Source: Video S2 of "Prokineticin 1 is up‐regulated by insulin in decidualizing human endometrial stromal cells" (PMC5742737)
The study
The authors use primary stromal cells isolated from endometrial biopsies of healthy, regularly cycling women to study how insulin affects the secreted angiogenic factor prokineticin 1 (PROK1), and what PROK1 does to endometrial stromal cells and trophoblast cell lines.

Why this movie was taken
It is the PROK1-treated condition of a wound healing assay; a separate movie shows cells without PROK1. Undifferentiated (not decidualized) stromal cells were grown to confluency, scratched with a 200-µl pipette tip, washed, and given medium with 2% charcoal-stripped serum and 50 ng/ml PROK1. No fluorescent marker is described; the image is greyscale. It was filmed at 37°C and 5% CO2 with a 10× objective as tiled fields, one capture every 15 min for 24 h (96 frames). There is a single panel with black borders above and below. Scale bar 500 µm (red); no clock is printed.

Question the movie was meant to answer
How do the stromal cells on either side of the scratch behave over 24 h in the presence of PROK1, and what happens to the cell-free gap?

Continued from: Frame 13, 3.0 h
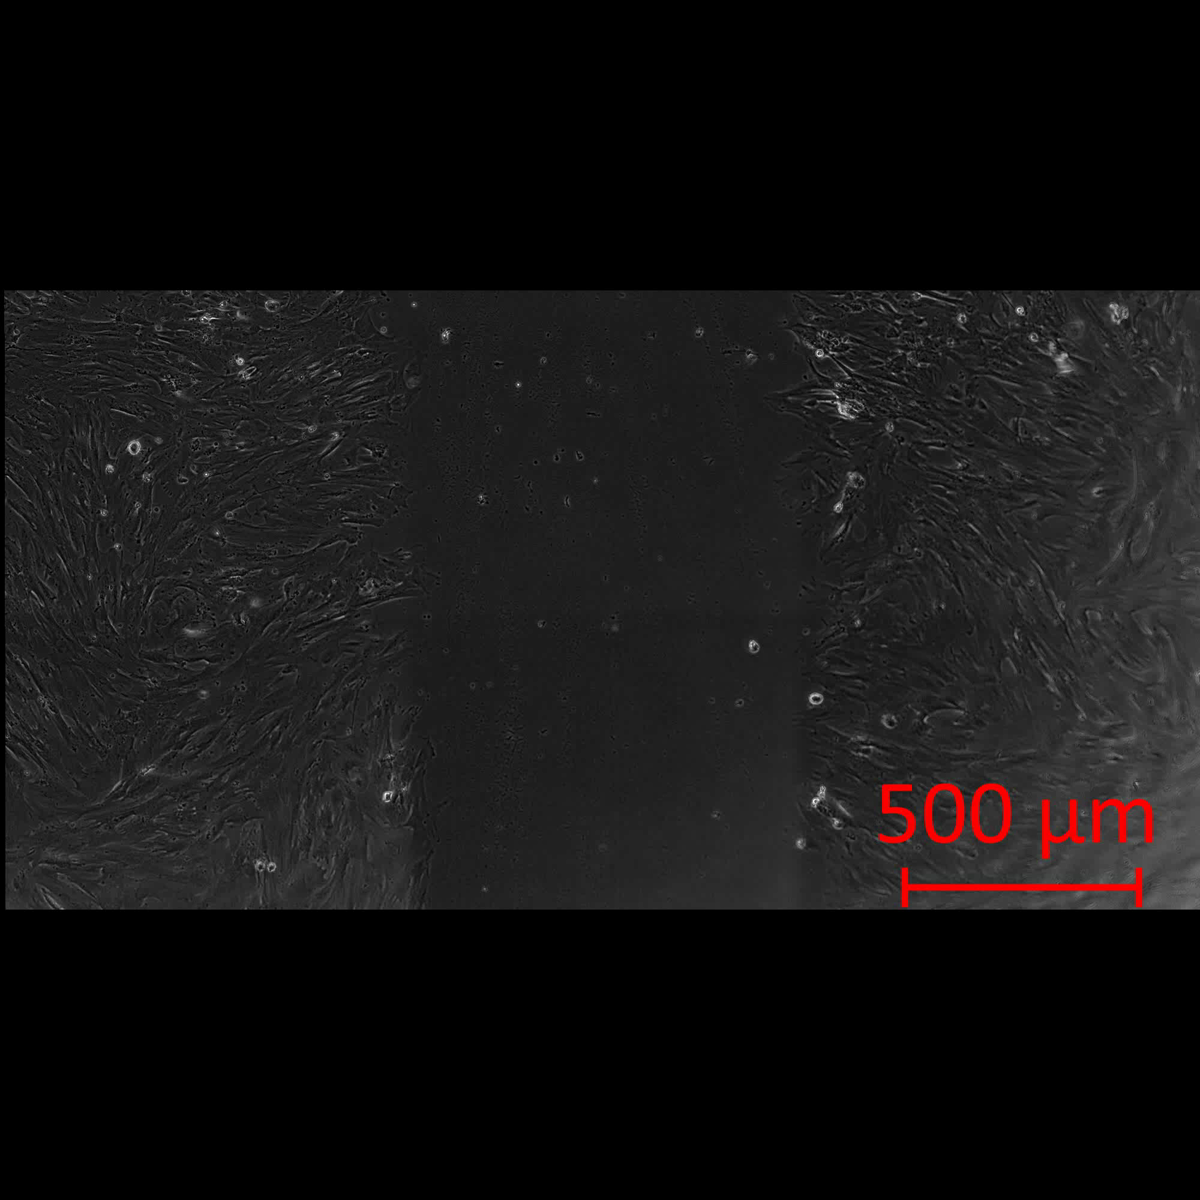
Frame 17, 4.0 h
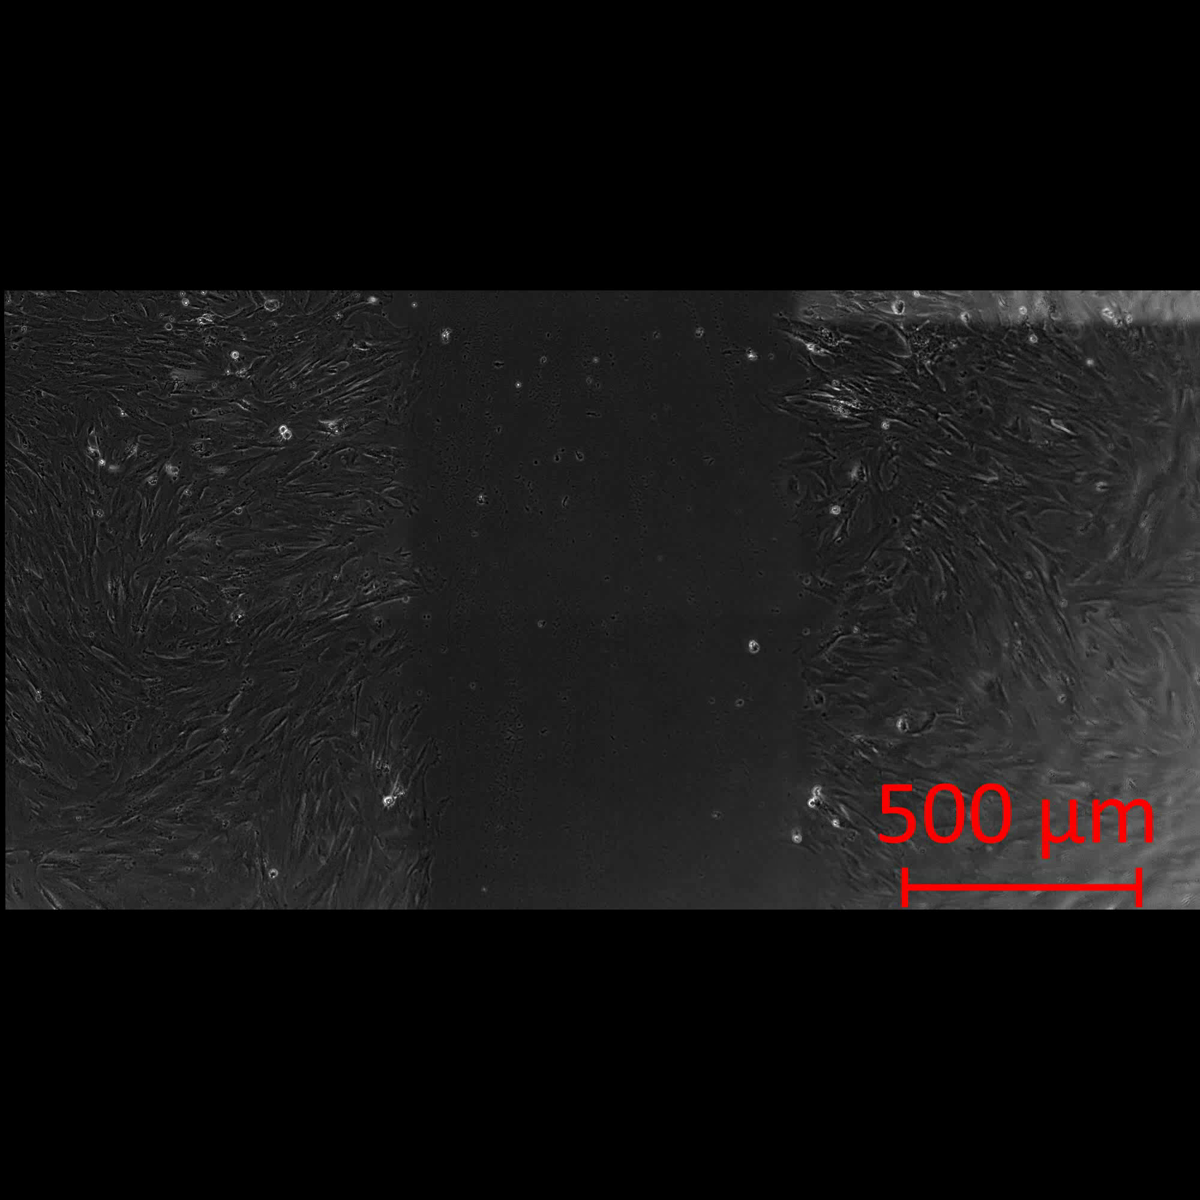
The stromal cells are now clearly dividing as well as beginning to migrate, so proliferation has not stopped in 2% stripped serum. At the damaged margin, the upper rounded cell becomes two-lobed at 3.3 h and has flattened by 3.5 h, the quick sequence expected of cytokinesis followed by daughters rebuilding adhesions. On the opposite side, the large sphere becomes two-lobed at 3.3 h and then loses its bright outline, leaving a flatter, granular patch by 4.0 h, so it has probably divided too. Nearer the lane, a newly rounded cell seen at 3.5 h becomes a tight pair by 4.0 h. By contrast, the newcomer in the small pair lower on that side loses its round form within 15 minutes while the older body stays round, as expected if the two were unrelated, loosely attached bodies.

Edge cells keep extending processes, and the upper clump is spreading into elongated cells, probably recovering from injury. Net advance is still at most tens of micrometres, leaving the lane about 800 µm wide; these few divisions have not visibly pushed the edge forward.

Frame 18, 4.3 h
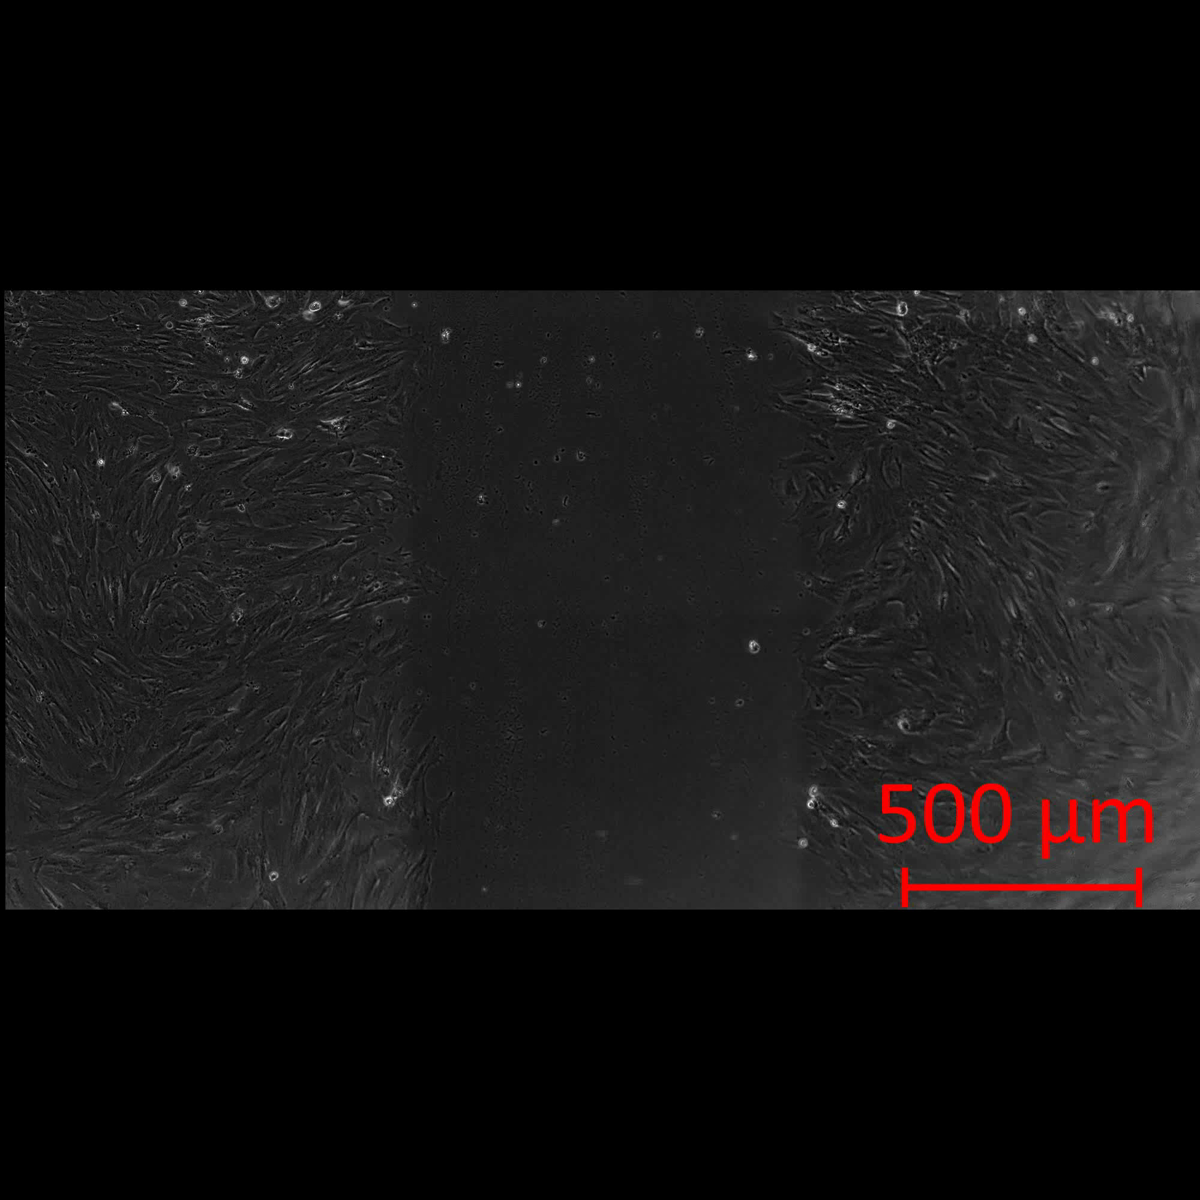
The stromal cells continue to divide while the wound edges stay almost still. Nearer the lane on the undamaged side, the tight pair from 4.0 h has lost its bright, rounded outline and become a flatter, broader body. Daughters rebuilding adhesions and spreading after cytokinesis would do this, which strengthens the mitosis reading and weakens a chance pairing of loose cells. Further back on that side, a cluster of irregular bright material has mostly gone, leaving one small round body; it could have flattened or washed away. A bright body newly prominent near the top may be a rounding cell or a drifting one.

Edge cells hold their short processes, and the lane remains about 800 µm wide, as expected over 15 minutes. Cells deep behind the damaged margin look sharper and more separate, but the tile's lighting also changed, so I do not read this as reorganisation; their bundles keep the same alignment.

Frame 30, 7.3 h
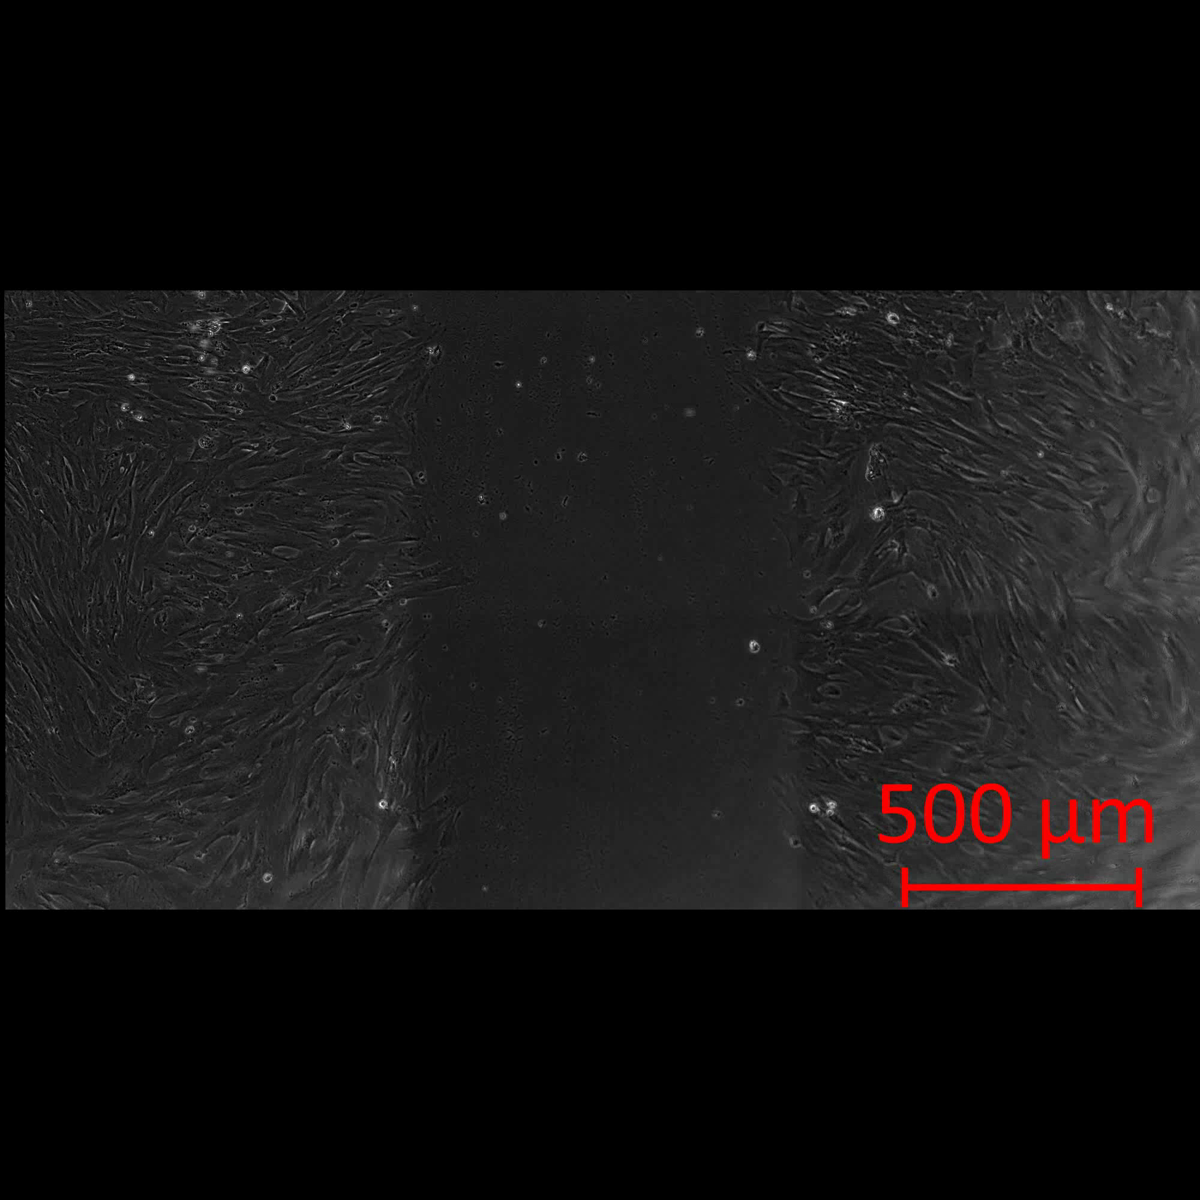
The stromal cells have moved from probing the free space to slow net migration. Over three hours, elongated cells beside the recovering upper clump push their tips up to about 100 µm into the lane, and a bundle midway along the opposite border gains about 70 µm. Elsewhere the edge has barely moved, so the lane is narrowed only locally. Advance in strands rather than as an even front suits mesenchymal cells, each probably coupling Rac-driven protrusion to rear contraction. Bundles already pointing into the lane seem to lead, perhaps because neighbours guide them by contact.

Division also reaches the front: midway down the damaged margin, an edge cell rounds by 6.3 h, splits into two equal lobes at 6.6 h and has flattened again by 7.1 h. In contrast, the round bodies left from the lower clump stay round, so they are probably loose or dying, and a rounded cell just above them fades by 5.6 h without resolved daughters. Behind the upper part of that margin, a bright, irregular body persists from about 5.8 h, too long for simple mitotic rounding, with a bubbly body beside it by 7.3 h; injury or death is possible. The bright body in the lane has neither spread nor crawled, so it contributes nothing to closure.

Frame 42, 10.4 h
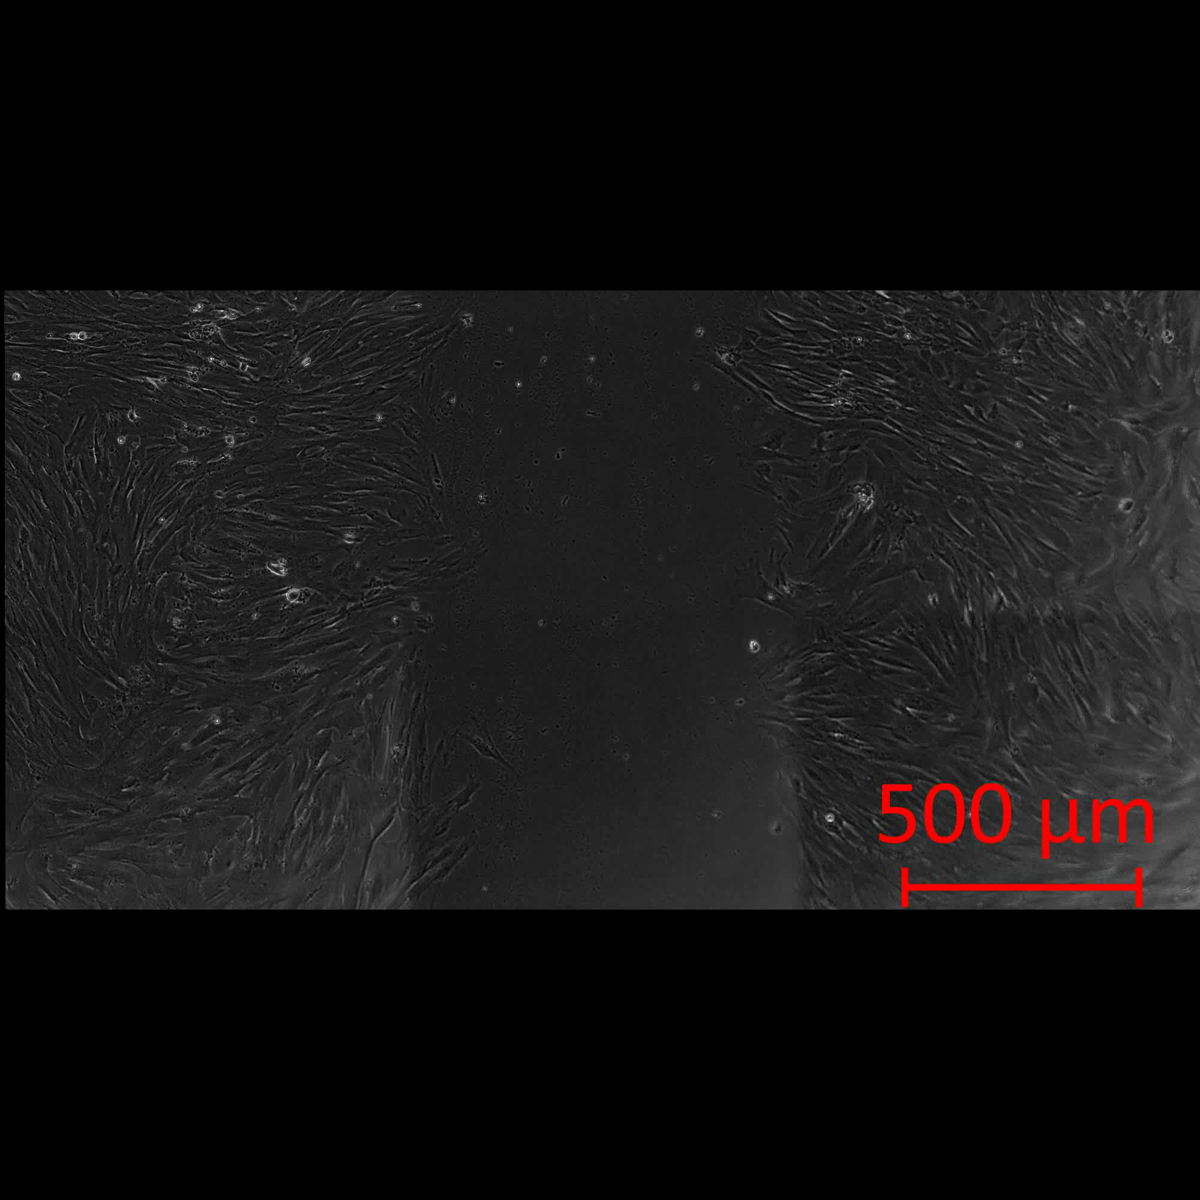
The stromal cells now migrate along most of both margins, so closure is under way. In the upper half each border gains roughly 50 µm in three hours, about 15–20 µm per hour, narrowing the lane to about 600 µm. Further down it remains nearer 700 µm. Behind the damaged margin, many broad cells become slender and point toward the free space, as expected if front protrusion and rear contraction align along one axis. Low on the opposite border, a few spindle cells have moved ahead of their neighbours, supporting loose, mesenchymal migration rather than sheet movement.

Division continues: next to the bubbly body behind the damaged margin, a cell is round at 8.8 h, bright and elongated at 9.3 h and flattened by 9.9 h, probably mitosis. The bubbly body itself persists without spreading, so death or injury is more likely there. Two irregular bright bodies deep in the opposite monolayer, visible from 9.9 h, could be dividing or dying. Most of the advance comes from cells crawling out of existing bundles.

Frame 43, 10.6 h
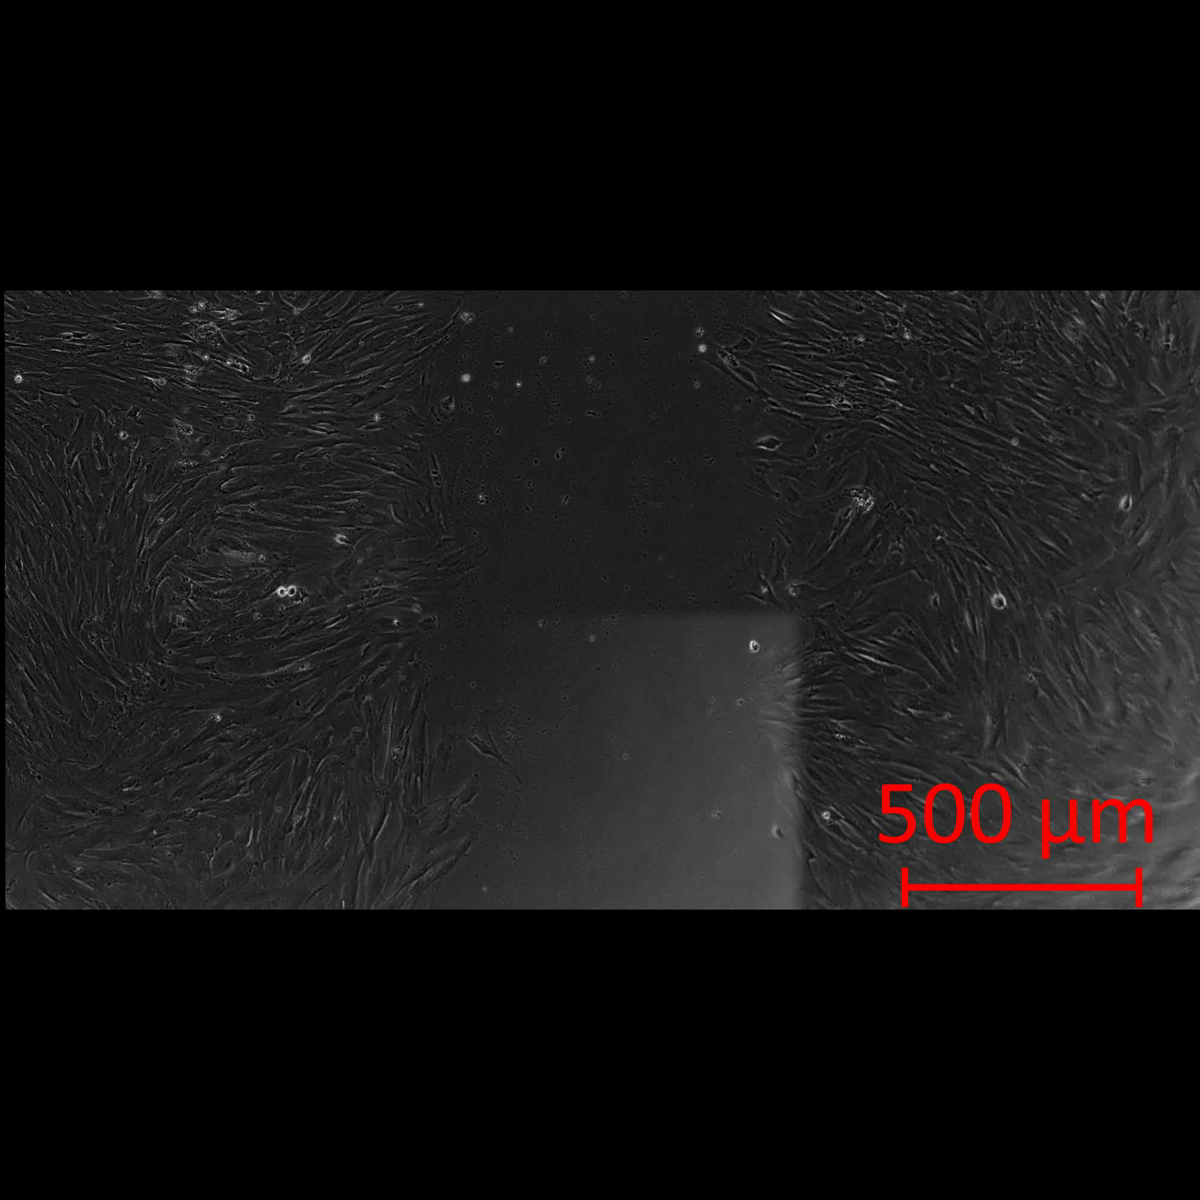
The stromal cells continue slow migration while some appear to enter or finish division. Neither border gains measurably in 15 minutes, so the lane stays about 600 µm wide above and nearer 700 µm below; the brightening of the lower lane is tile illumination. The spindle cell ahead of the lower undamaged border keeps its long process into the free space and its body shifts by roughly 10 µm at most, consistent with individual crawling.

Deep on that side, the upper of the two irregular bright bodies has lost its bright outline, while the lower gives way to two small, equal spheres in contact. Cytokinesis would produce this pair, but a similar pair earlier proved doubtful, so both must flatten to settle it. Behind the damaged margin, a new bright sphere among flat cells is probably mitotic rounding. The bubbly body still has not spread, keeping injury or death more likely. At the upper part of that margin, one edge cell becomes broader and bright-rimmed, perhaps retracting or starting to round.

